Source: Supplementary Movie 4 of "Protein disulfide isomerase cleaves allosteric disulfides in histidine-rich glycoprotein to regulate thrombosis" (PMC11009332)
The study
The authors injure blood vessels of living mice and follow clot formation by intravital microscopy, to test what HRG and PDI do in it.

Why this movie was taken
HRG was already known to bind both activated factor XII and heparan sulfate on the vessel wall, so its role was examined in mice lacking factor XII (F12-/-). Adult males received control siRNA (left panel, Ctrl siRNA) or siRNA to lower plasma HRG (right panel, HRG siRNA) about 66 h before imaging. A cremaster muscle arteriole was injured by laser. Green: fibrin (Alexa-488 antibody 59D8). Red: platelets (Dylight-649 anti-CD42c). The greyscale image shows the vessel and surrounding tissue. The movie runs at 16 times recorded speed; no clock is printed, and the frame interval and moment of injury are not stated. Scale bar 30 µm.

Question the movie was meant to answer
In mice without factor XII, does lowering plasma HRG change platelet accumulation or fibrin generation after laser injury, and if so how?

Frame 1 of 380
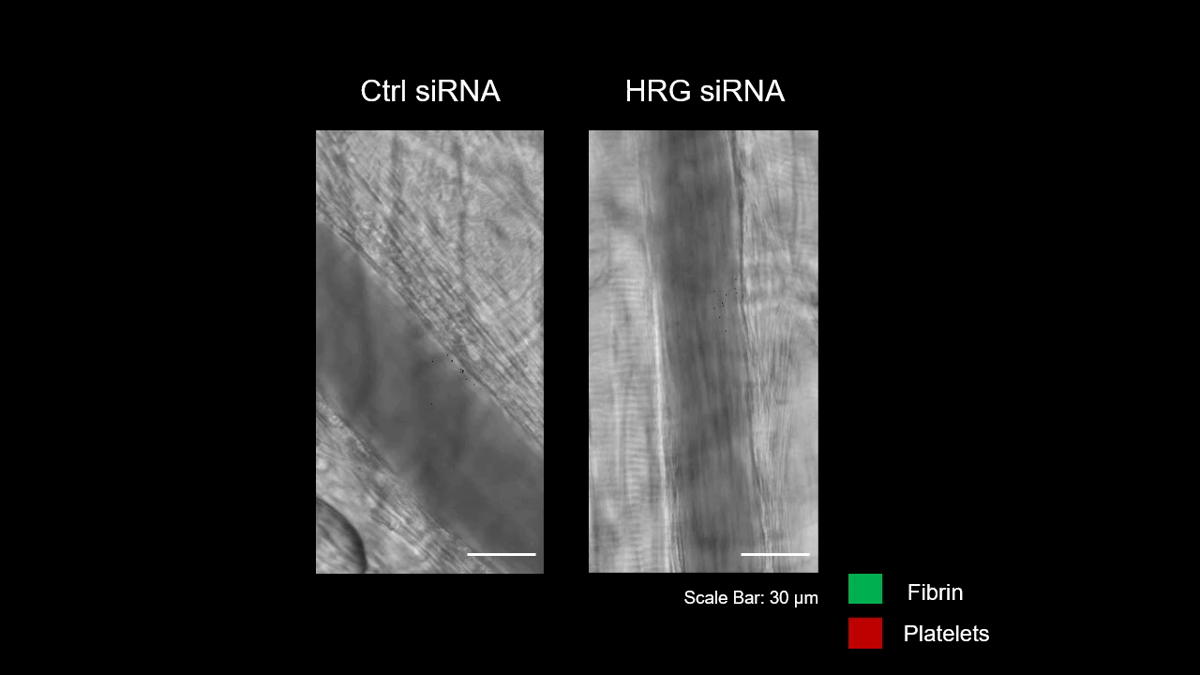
Each panel shows a living cremaster arteriole carrying blood between its walls, with striated skeletal muscle alongside. The control vessel is about 54 µm across and the HRG siRNA vessel about 37 µm, a difference in calibre that could itself affect flow and clot size. Intact endothelium normally keeps platelets and coagulation at rest, partly because its heparan sulfate helps antithrombin inhibit clotting proteases. Laser injury breaks that restraint: in other work with this model, platelets adhere and aggregate at the wall while tissue factor drives thrombin generation and fibrin formation, and PDI secreted by activated platelets and endothelium supports both.

These mice lack factor XII, so the contact pathway cannot start and HRG has no factor XIIa to bind. If HRG restrains clotting only through factor XIIa, the two arterioles should respond alike. If lowering HRG still increases platelets or fibrin, HRG must have another brake, perhaps on PDI; a decrease could mean heparan sulfate is freed to support antithrombin.

For now both vessels are at baseline, or so soon after injury that no response is visible. Anti-CD42c shows no platelet accumulation, and 59D8, which recognises thrombin-cleaved fibrin rather than fibrinogen, shows no deposit. Both lumens are open and filled with light-absorbing red cells, though a still frame cannot show flow. The tiny black specks near the walls are probably overlay artefacts, not platelets.

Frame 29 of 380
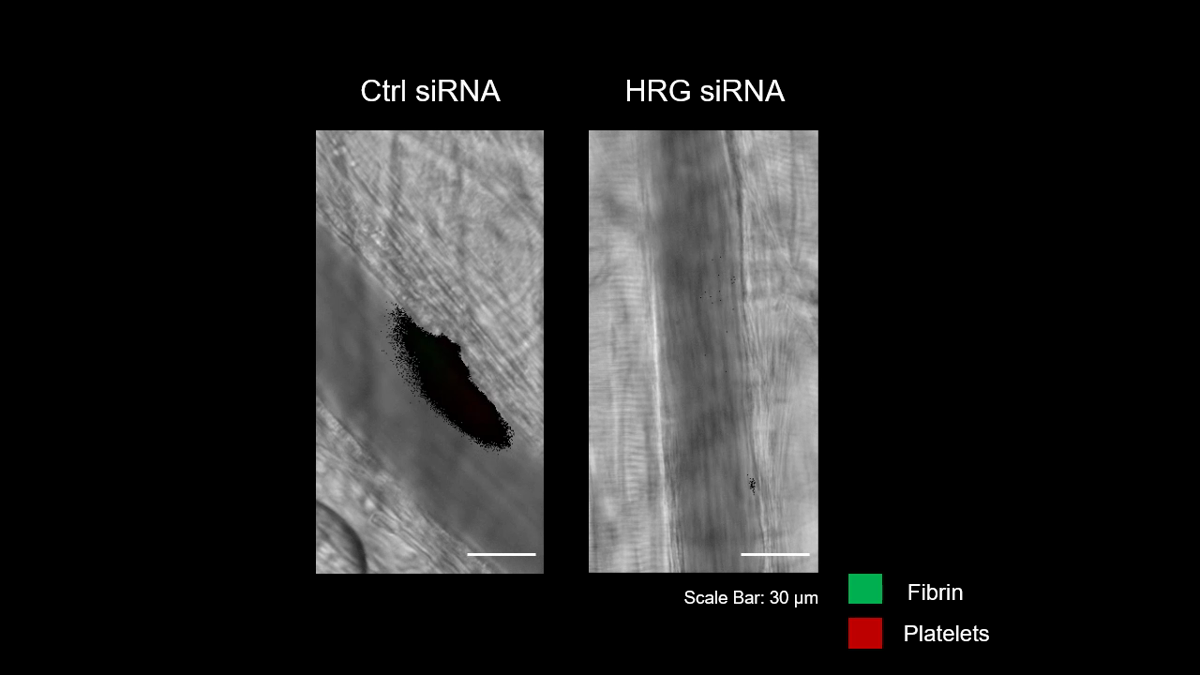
Platelets have begun to accumulate on the injured wall in the control siRNA mouse. The wall was still bare shortly before, so the laser injury was probably delivered only moments ago. Weak anti-CD42c signal lies along the wall and bulges into the still-open lumen. A barely detectable 59D8 signal toward one end may be the first fibrin or light from the damaged wall. If fibrin, thrombin is forming without factor XII, as expected when tissue factor starts clotting. The dark area probably marks low-level fluorescence replacing the tissue image, so its extent overstates the dense clot.

The earlier note dismissed all black marks as artefacts; larger patches probably carry real, dim signal.

In the HRG siRNA arteriole, an elongated wall patch appeared and vanished, and later small patches changed position. These are probably platelets passing or briefly touching the wall, without stable adhesion. Its injury may not have happened yet, so this difference says nothing about HRG.

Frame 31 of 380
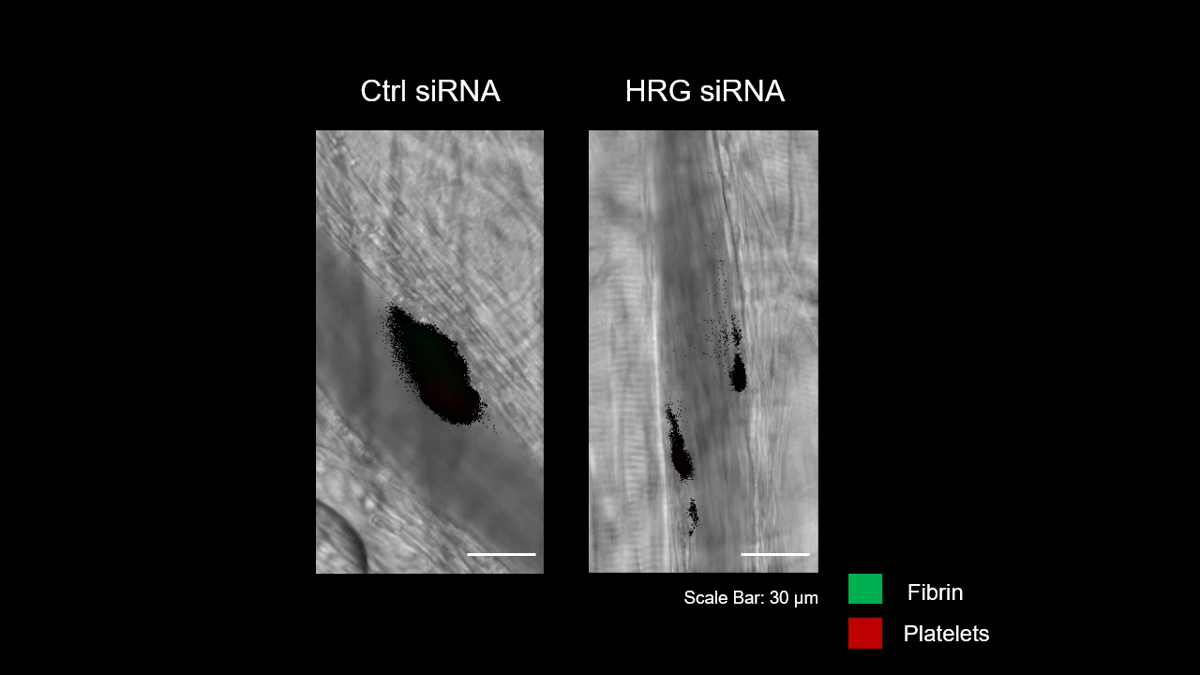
Both arterioles now begin to constrict, so both walls have probably been injured at almost the same moment. In each vessel the wall starts to move inward together with the first stable platelet signal, by several micrometres upstream of the site in the HRG siRNA arteriole; smooth muscle contraction is the likeliest cause, because the neighbouring muscle barely moves.

In the control arteriole, the young platelet clot is changing shape faster than it is growing. Its thin end along the wall narrows to a point and then disappears, leaving a shorter, rounder mass that bulges into the lumen. Loosely attached platelets there were probably sheared off by flow, or pulled into the mass as platelet contacts tightened; no detached fragment is visible to decide between these. The weak 59D8 signal is still at one end while anti-CD42c dominates the other. Its persistence slightly favours real early fibrin, and so thrombin generation without factor XII.

In the HRG siRNA arteriole, platelets now gather along both walls. The largest patch carries faint anti-CD42c and has lengthened along the vessel, with its densest part shifted by roughly 10 µm, so these platelets are probably rolling or exchanging rather than firmly anchored. HRG's effect cannot yet be judged.

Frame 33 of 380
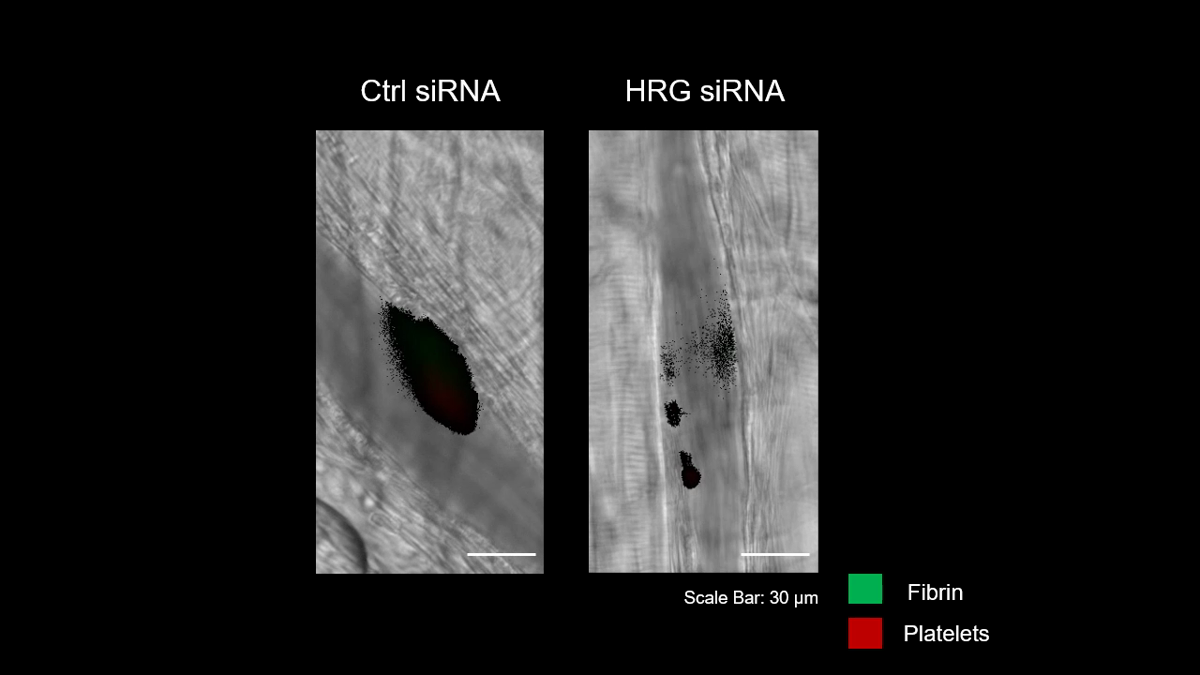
The HRG siRNA arteriole is closing down fast: upstream of the injured stretch its lumen has fallen from about 37 to 19 µm as the wall moves inward, probably a smooth muscle response to the injury. Its platelets still fail to hold on to the wall. The dense patches vanished from one wall, then compact ones with faint anti-CD42c reappeared there in new positions. This turnover corrects my earlier reading of platelets gathering or rolling: they are more likely different platelets passing through, and constriction could be changing the shear they meet. What does persist is a diffuse, dim signal by the opposite wall, which has become denser. It could be a focal response to injury or out-of-focus light; its marker is unreadable.

The control clot is recruiting platelets and packing them more densely. Anti-CD42c brightens at one end, which becomes blunt and extends a few micrometres along the arteriole. A small platelet bud appeared there beside the wall and was gone a moment later, either sheared off or drawn into the mass. The 59D8 signal stays at the other end and brightens only slightly, so platelet accumulation is outpacing any fibrin formation. HRG's effect still cannot be judged.

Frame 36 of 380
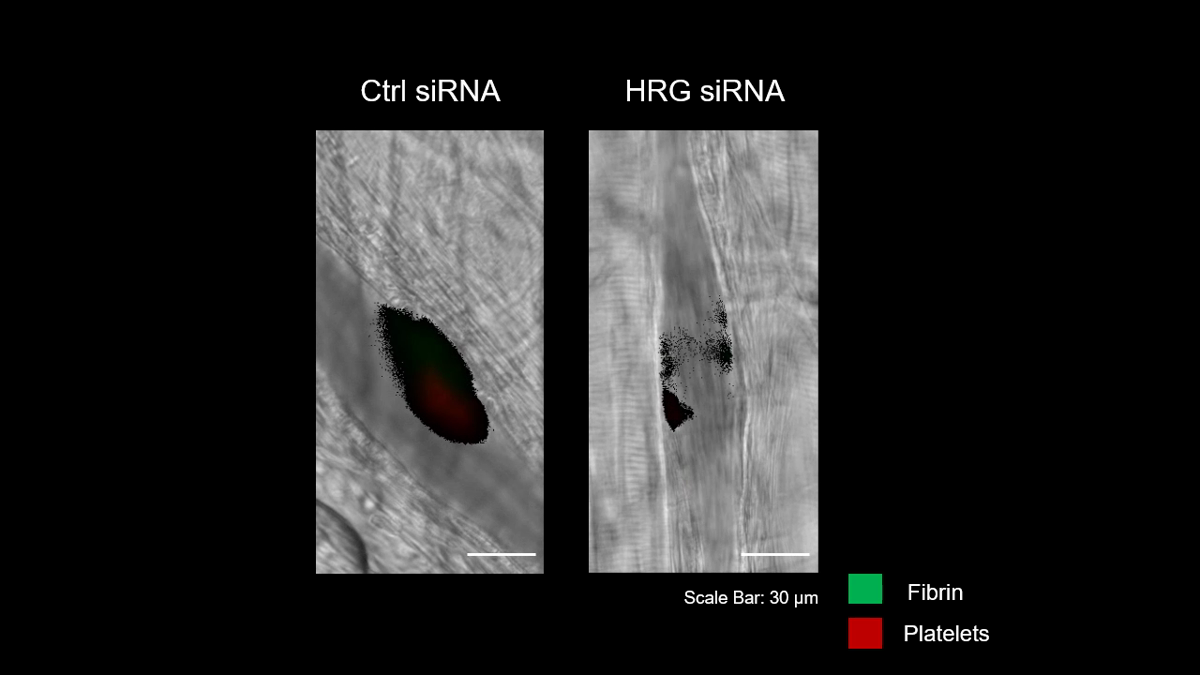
In the control arteriole, platelets continue to join the clot faster than they leave. Anti-CD42c brightens steadily and the platelet-rich end pushes several micrometres further along the vessel, while the opposite end stays anchored. The 59D8 region beside it has become slightly clearer but has not spread, which fits early fibrin forming without factor XII, though it is still too dim to be sure. This vessel has constricted too, from about 54 to 31 µm just downstream of the clot.

In the HRG siRNA arteriole, platelets now hold on to the wall at one site: a compact patch stayed in place, roughly doubled in area and gained faint anti-CD42c. This corrects my view that platelets were only passing through. A second, teardrop-shaped platelet clump crept a few micrometres, its tail trailing toward the first, then vanished at once; it was probably a weakly tethered aggregate swept off by flow, which would run from the tail toward the head. The diffuse signal across the lumen thinned and returned, so it is not steady growth. The lumen is down to about 15 µm upstream but barely narrowed beside the patch, perhaps because the laser damaged the muscle there. Since both walls began constricting together, the clots are probably of similar age, but one brief interval gives no verdict on HRG.

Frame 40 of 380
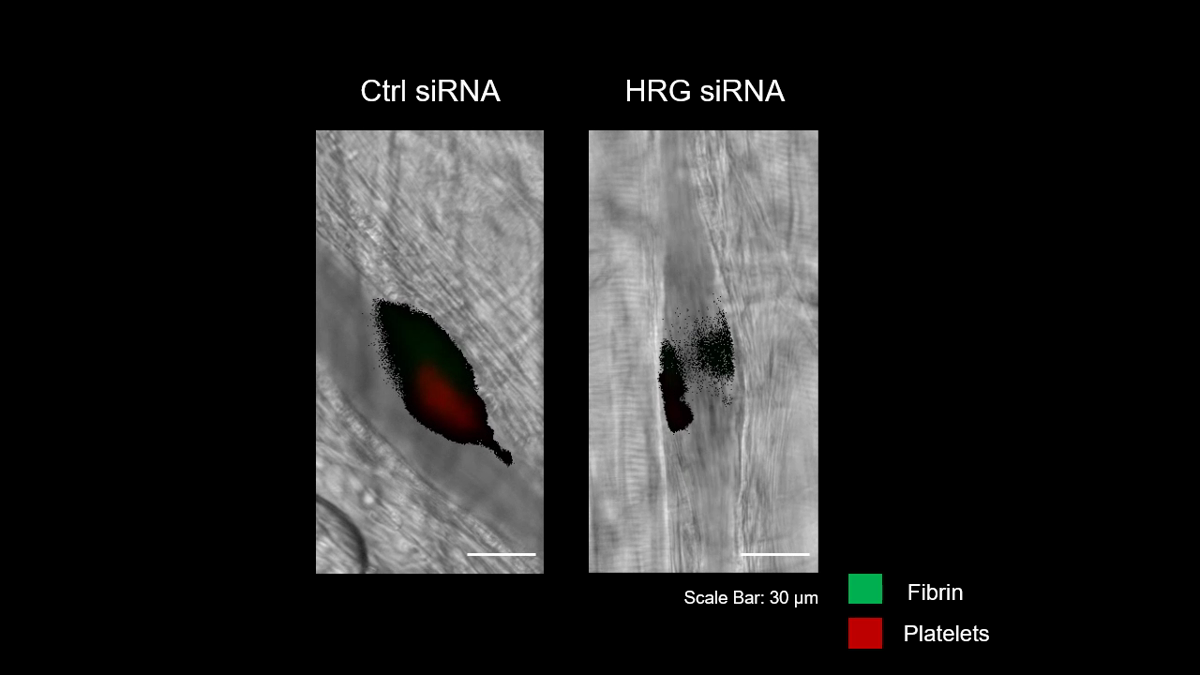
In the HRG siRNA arteriole, platelets are now building a real wall clot. The anchored patch and the loose signal beside it on the same wall have merged into one continuous mass about 40 µm long, with faint anti-CD42c along much of it. The other end of this mass and the diffuse signal by the opposite wall now hint at 59D8, which I had called unreadable. If this is fibrin, thrombin is forming here too without factor XII, but the diffuse part still fluctuates and may be out-of-focus light. Upstream the lumen has shrunk to about 13 µm, a third of its resting width, so flow past this clot has probably changed a great deal.

In the control arteriole, the clot keeps its platelet-rich core while platelets string out from that end. A small nub came and went, then a thin, knobbed tail reached roughly 15 µm along the wall. These are probably loosely tethered platelets drawn downstream by flow, which could either consolidate or break away. 59D8 barely changes. The HRG siRNA clot is far fainter in anti-CD42c, and a large difference in injury time no longer looks likely; the narrower vessel and injury size remain possible reasons.

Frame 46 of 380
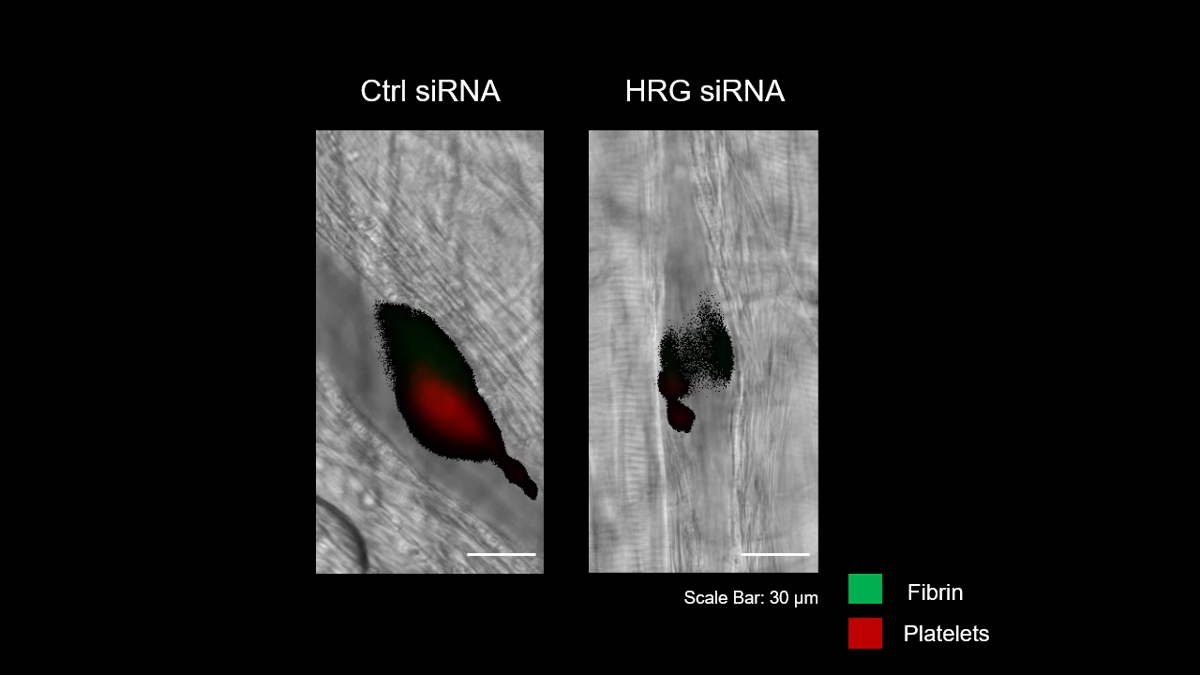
In the control arteriole, platelets keep accumulating faster than they are lost. Anti-CD42c brightens in the core, the mass swells into the lumen, and its tail thickens and reaches about 15 µm further along the vessel. The tail now carries faint anti-CD42c, confirming that it contains platelets. Flow is probably dragging them downstream while platelet contacts hold the string together; no breakaway is visible.

In the HRG siRNA arteriole, flow faltered: for one frame individual red cells became visible both upstream and downstream of the clot, where they are normally blurred by motion. Blood had nearly stopped, probably because constriction and clot together choked the vessel, and then moved again. The platelet mass is both growing and reorganising. Its total anti-CD42c rises almost fourfold while it pinches into two rounded clumps joined by a thin neck, through platelet contraction or shear loss at the waist. A fine strand trailed from the outer clump, then disappeared, probably retracted or sheared off.

The hint of 59D8 by the opposite wall is slightly clearer, favouring early fibrin, though light from damaged wall remains possible. In both vessels, this signal lies apparently upstream of most platelets, perhaps near the injury. HRG's effect remains unresolved.

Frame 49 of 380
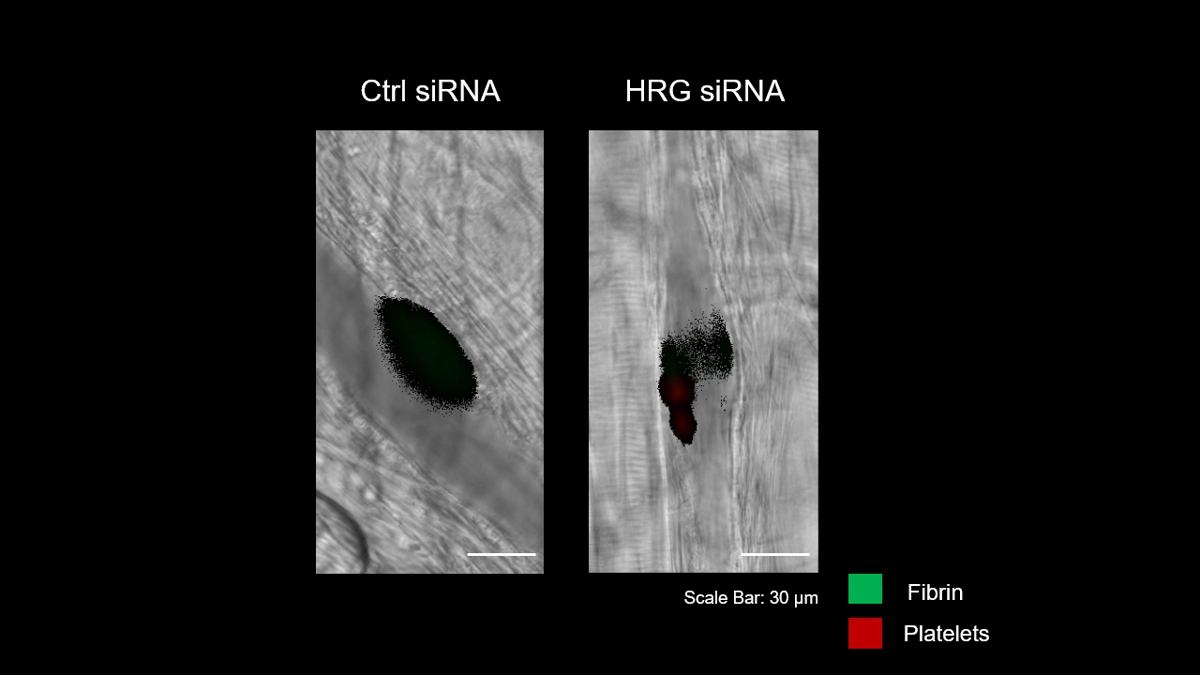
The control clot has just embolised: nearly all its platelets were lost at once. Beforehand the anti-CD42c core slid about 9 µm downstream and its tail lengthened, while the upstream 59D8 region stayed put. Flow drag on the enlarged mass probably exceeded its hold on the wall. No detached fragment is visible, but a loss this abrupt and complete fits washout far better than contraction or gradual shedding, and it supports the flow direction inferred from the tail.

The dim 59D8 signal remains without platelets, so it belongs to the wall or something fixed to it: early fibrin, or light from damaged tissue. The "anchored end" I described was therefore this region, not firmly held platelets.

In the HRG siRNA arteriole, both platelet clumps stay attached and brighten modestly; their neck thickens and the outer one reaches a few micrometres downstream, so growth has resumed. The opposite-wall signal weakens, making it poor evidence for fibrin. One embolus cannot reveal HRG's effect.

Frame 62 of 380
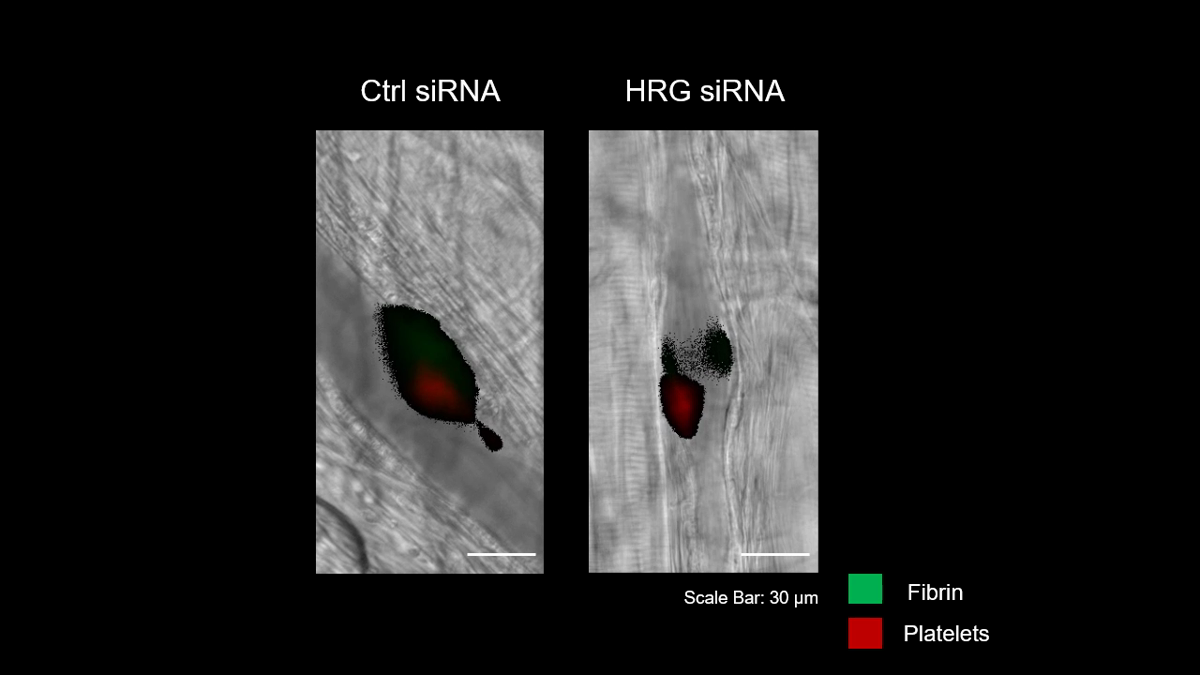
Both arterioles are cycling between platelet loss and rebuilding, so shear and recruitment are competing on each wall. In the control arteriole, platelets are rebuilding on the site that just embolised: anti-CD42c returns at the downstream end of the persistent 59D8 region and brightens steadily. The surface there evidently still captures platelets, perhaps through remaining adhesive proteins and local thrombin. A small patch, probably platelets, appears about 10 µm downstream, grows in place, then joins the main mass by a thin neck. The earlier tail may therefore have formed partly by local capture, not only by drag. The 59D8 signal looks slightly clearer, but fibrin remains unproven.

In the HRG siRNA arteriole, the outer clump stretches downstream, then most of it vanishes at once, probably torn off at the neck. The inner clump holds, swells and brightens into one compact mass, while the dim signal upstream recedes. Its brighter anti-CD42c cannot be credited to HRG loss so soon after the control embolus.

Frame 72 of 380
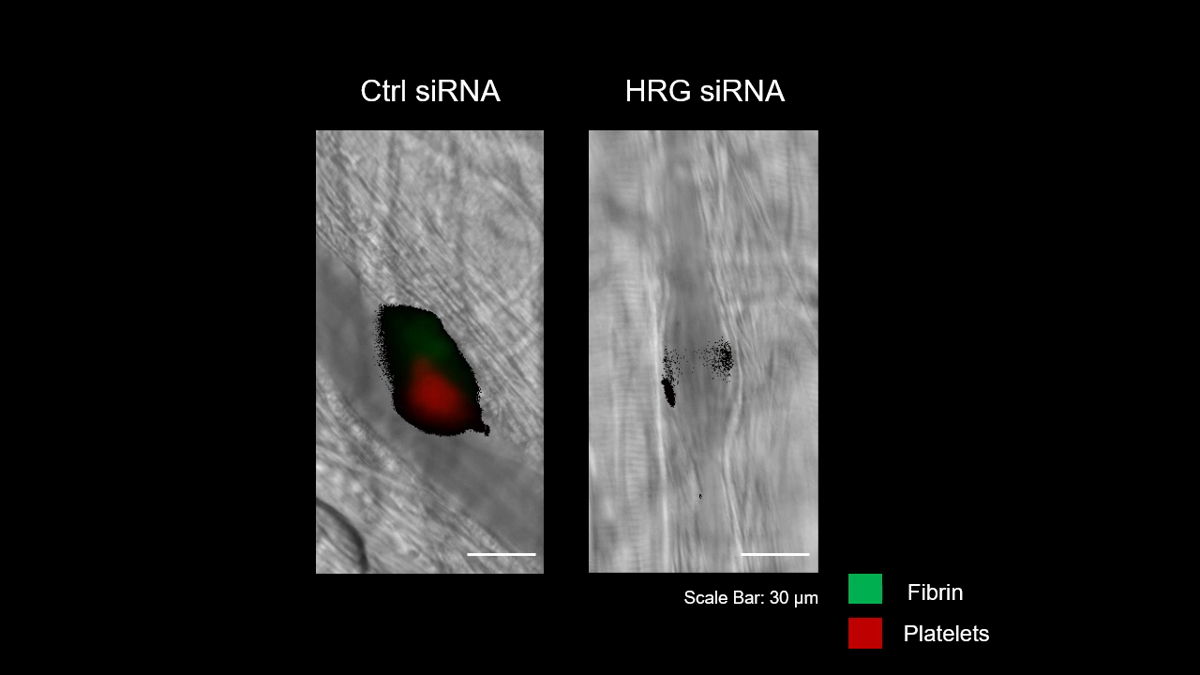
The HRG siRNA arteriole has now embolised too: the compact anti-CD42c mass that had been swelling is lost almost at once, leaving a small remnant on the wall. Flow probably tore the clot off once it outgrew its hold, though no fragment is seen leaving. The remnant flattens into a thin streak along the wall without rebuilding, so the wall still holds a few platelets but captures few new ones for now. The faint 59D8 signal across the lumen thins as well, which again argues against established fibrin there, although late focus drift may contribute.

In the control arteriole, the small downstream patch shrinks to a nub, shed or drawn in, while the core brightens, widens and pushes downstream. 59D8 rises by about a third upstream, in a region that should only fade if it were damaged tissue, so fibrin is probably starting to build. Platelets still outpace it, with anti-CD42c more than doubling.

Such instability fits other work in which lack of factor XII makes clots unstable (PMC13073903). With one major washout on each side, the larger control clot may partly reflect where each vessel is in its cycle, not HRG.

